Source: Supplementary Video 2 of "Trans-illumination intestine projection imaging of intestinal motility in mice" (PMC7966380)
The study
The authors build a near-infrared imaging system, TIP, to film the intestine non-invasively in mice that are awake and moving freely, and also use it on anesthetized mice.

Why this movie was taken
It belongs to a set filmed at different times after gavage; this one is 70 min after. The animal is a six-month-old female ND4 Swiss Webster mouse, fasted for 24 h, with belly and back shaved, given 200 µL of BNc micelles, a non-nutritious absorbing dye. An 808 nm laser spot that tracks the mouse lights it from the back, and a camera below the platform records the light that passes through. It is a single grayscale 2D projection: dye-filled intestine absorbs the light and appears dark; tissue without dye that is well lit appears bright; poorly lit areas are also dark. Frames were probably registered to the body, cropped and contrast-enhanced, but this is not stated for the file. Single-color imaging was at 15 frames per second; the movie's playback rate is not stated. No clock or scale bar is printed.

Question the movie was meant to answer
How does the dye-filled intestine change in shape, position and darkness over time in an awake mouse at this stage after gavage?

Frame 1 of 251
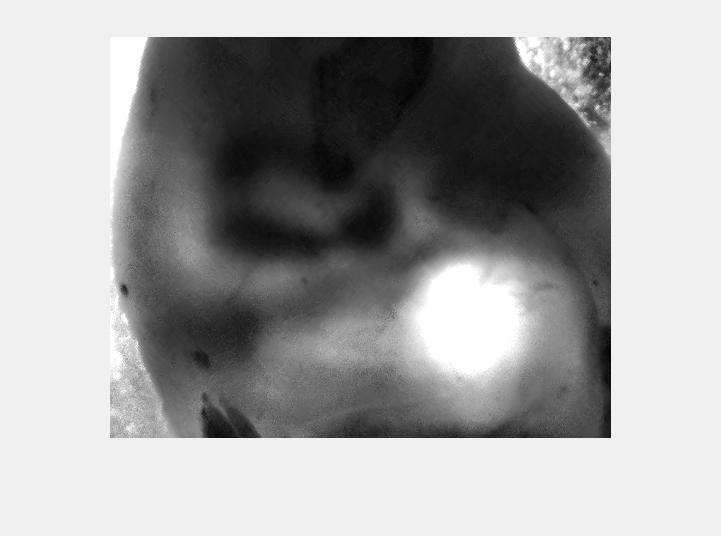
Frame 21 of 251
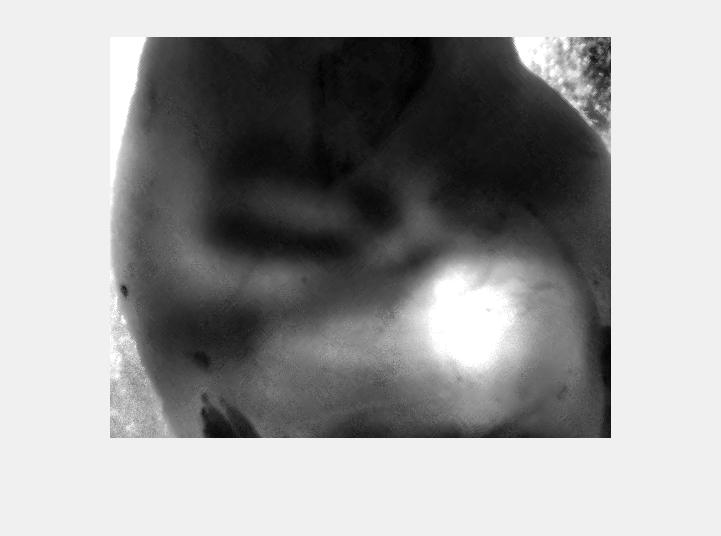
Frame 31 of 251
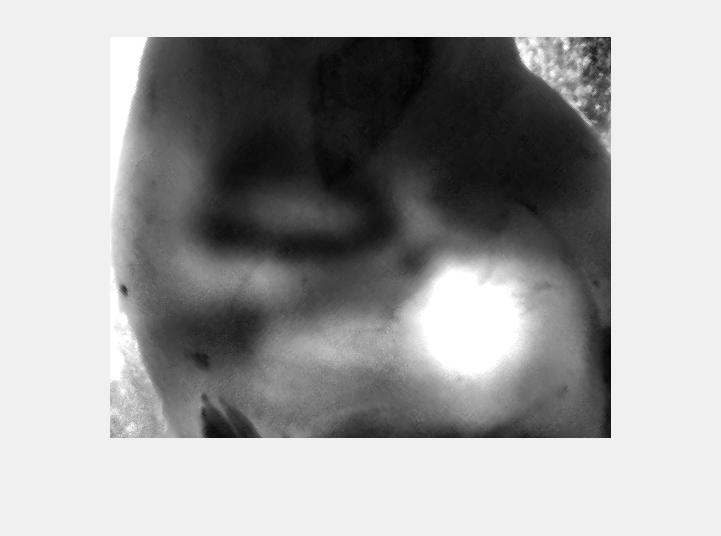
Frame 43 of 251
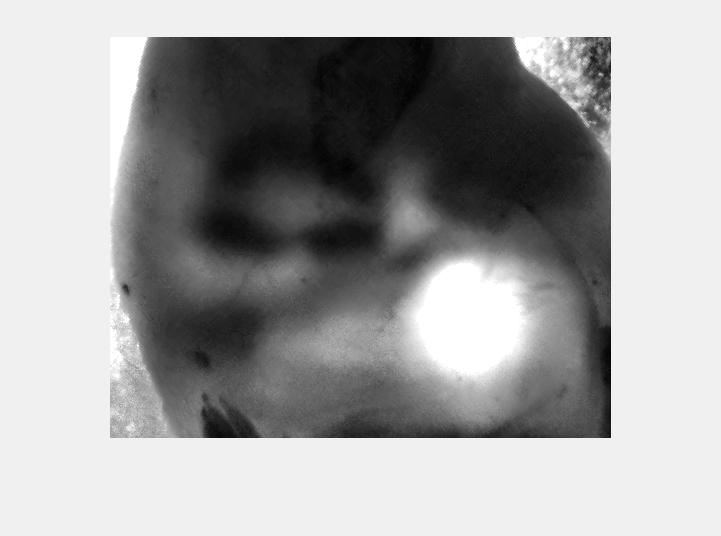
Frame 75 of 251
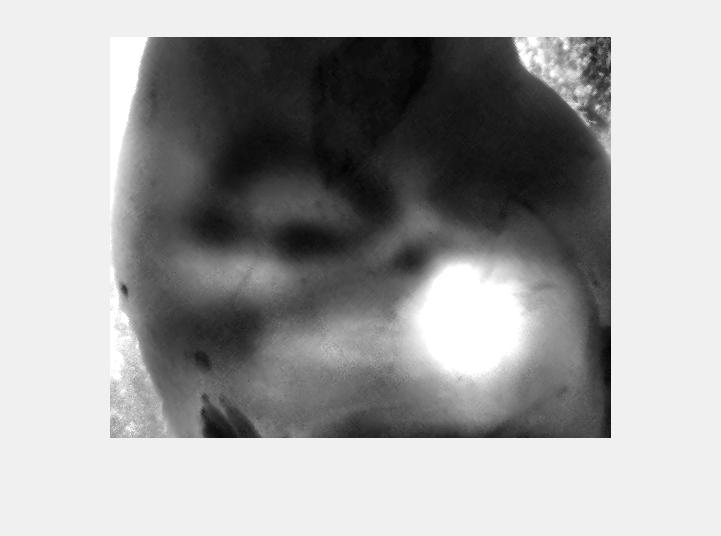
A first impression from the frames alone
Nearly standing, antiphase segmentation: each ring closes where a pool sat half a cycle before. Seen: the same bowel alternates between complementary states. Examples are a neck beside the bend (15, 108-111) against a waist nearer the flank with a central pool (75-79, 115-117), each returning after about 15 frames. Squeezed sites hardly slide while closed. Established: segmentation is built of stationary or very short contractions, and one proposed mechanism is interaction of two interstitial-cell pacemaker networks. Inference: this is a checkerboard pattern in an awake, intact, fasted mouse given non-nutritious dye, although segmentation is usually linked to nutrients.

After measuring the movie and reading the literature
Gut rings close alternately, while their sites creep
In one film of an awake mouse, the dye-filled gut is pinched by standing rings that close where dye had pooled half a cycle earlier (55 of 56 rings); this is Cannon's classic mixing pattern and the paper reports it, though it does not appear to describe that the ring positions creep along the gut each cycle.

Cause is untested: the files hold no nerve block, mutant, electrical record or nutrient meal. What follows concerns movement, in one bowel loop of one awake mouse, with three further films.

The small bowel mixes by segmentation: rings pinch it into pools, relax, and new rings pinch the pools. The first reader saw this, and the pixels agree. Neck and waist states alternate. A map along the curved bowel shows a lattice of squeezed patches and pools. Of 56 rings, 55 closed on a place darker than average 8 frames before, against 60% by chance. Sites 50 px apart are opposed (r -0.51; shuffled -0.10 to +0.12). Rings stand: 52 of 53 patches move at less than half the speed of a synthetic travelling wave. Skin marks are still, and a path off the bowel shows no lattice.

One part of the claim fails. The lattice leans. At a fixed place the next cycle matches poorly (r 0.24, 16 frames); shifted 18 px toward the flank it matches at 0.61. Of 50 paired rings, 47 were followed by one nearer the flank. Equivalently, two unequal components run opposite ways, at 19.0 and 13.7 frames. Recurrence of about 15 frames, as the reader said, holds.

The alternation repeats in Video 3 (clear in one limb, weak in the other) and barely passes its null in Video 4, both after filtering flicker. Video 1 shows travelling stripes.

The best account is Cannon-type segmentation, probably paced by slow waves. At an assumed 15 frames per second the rate is 0.79-0.94 Hz, between the paper's duodenum and jejunum values, though above the 40 per minute cited elsewhere. A neural account exists in guinea pig. Two interacting pacemakers cannot be tested from shape alone.

The source paper already has the finding: a map of this video, the pool-to-ring exchange, long alternating maps, and a discussion of two pacemakers and the non-nutritious meal; its authors told reviewers that no nutrient is needed. A review defines segmentation likewise.

What remains is the creep, found in all four stretches with alternation, including the two limbs of Video 3 in opposite screen directions, as one gut direction would give. I found no description of it, but the two papers most likely to contain one could not be opened, and bowel sliding is not excluded. Dye placed at a known end, with creep compared with dye-front speed, would test it.

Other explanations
1. Travelling peristaltic rings only, about 0.03. For: unequal two-way power; dye enters the flank end during the film. Against: rings stand, unlike the travelling control and Video 1.
2. Sliding or overlapping loops, breathing, registration error, about 0.02. For: a single projection; flicker does contaminate Videos 3 and 4. Against: still skin marks, no lattice off the bowel, necks visible.
3. Neural segmentation as main driver, about 0.2. For: enteric nerve block abolishes it in guinea-pig jejunum. Against: rate in the range of the pacemaker. Not testable here.
4. Two pacemaker networks coupled by phase and amplitude: proposed by a co-author. Not testable here; the mechanical film shows only rings.
5. Two contraction-wave trains from opposite directions with unequal periods (19.0 and 13.7 frames): this is a description equivalent to a leaning lattice; whether real wave trains exist is untested.
6. Slow shift of the bowel through longitudinal muscle giving apparent creep: not excluded, as the wall has no landmarks. Against a large role: shift goes on in one direction at a near-constant rate while the loop stays in place.

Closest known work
Nearest: PMC7966380 (source; opened). Same film, pattern, name and proposed cause; it shows the pool-to-ring exchange. Left as new: only the measured creep and the unequal two-way periods.
PMC3989585 (opened): defines segmentation as stationary or very short propagating contractions at the pacemaker rate; reviews two-pacemaker and neural accounts. Differs: review, no awake mouse film.
PMC7817771 (passages opened): ex vivo mouse intestine, contractions about 37/min, segmentation patterns with lidocaine plus L-NNA and SNP; cites 40/min awake.
PMC3088688 (passages opened): guinea-pig jejunum, nutrient-induced, neural; includes stationary and slowly propagating short contractions in both directions.
PMC4740389 (opened; find words returned references only): model of coupled pacemaker oscillators.
PMC4885742, PMC4572367 (Huizinga 2014, 2015): not available, so their maps, the likeliest place for a leaning lattice, were not compared.
PMC5211619 (1902 note on Cannon): title and opening only.

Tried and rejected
Strict standing checkerboard at fixed sites: rejected. My own first correction of the period from 15 to 18-19 frames: withdrawn, since direct recurrence is 15-16 and 19 is only the stronger spectral component. A Video 4 cycle of 42 frames came from the edge of a search window; with a wider window it is 40, while its spectrum peaks at 46.5. Body motion and flicker: rejected. Time base by matching Fig. 2b by eye: not decisive.

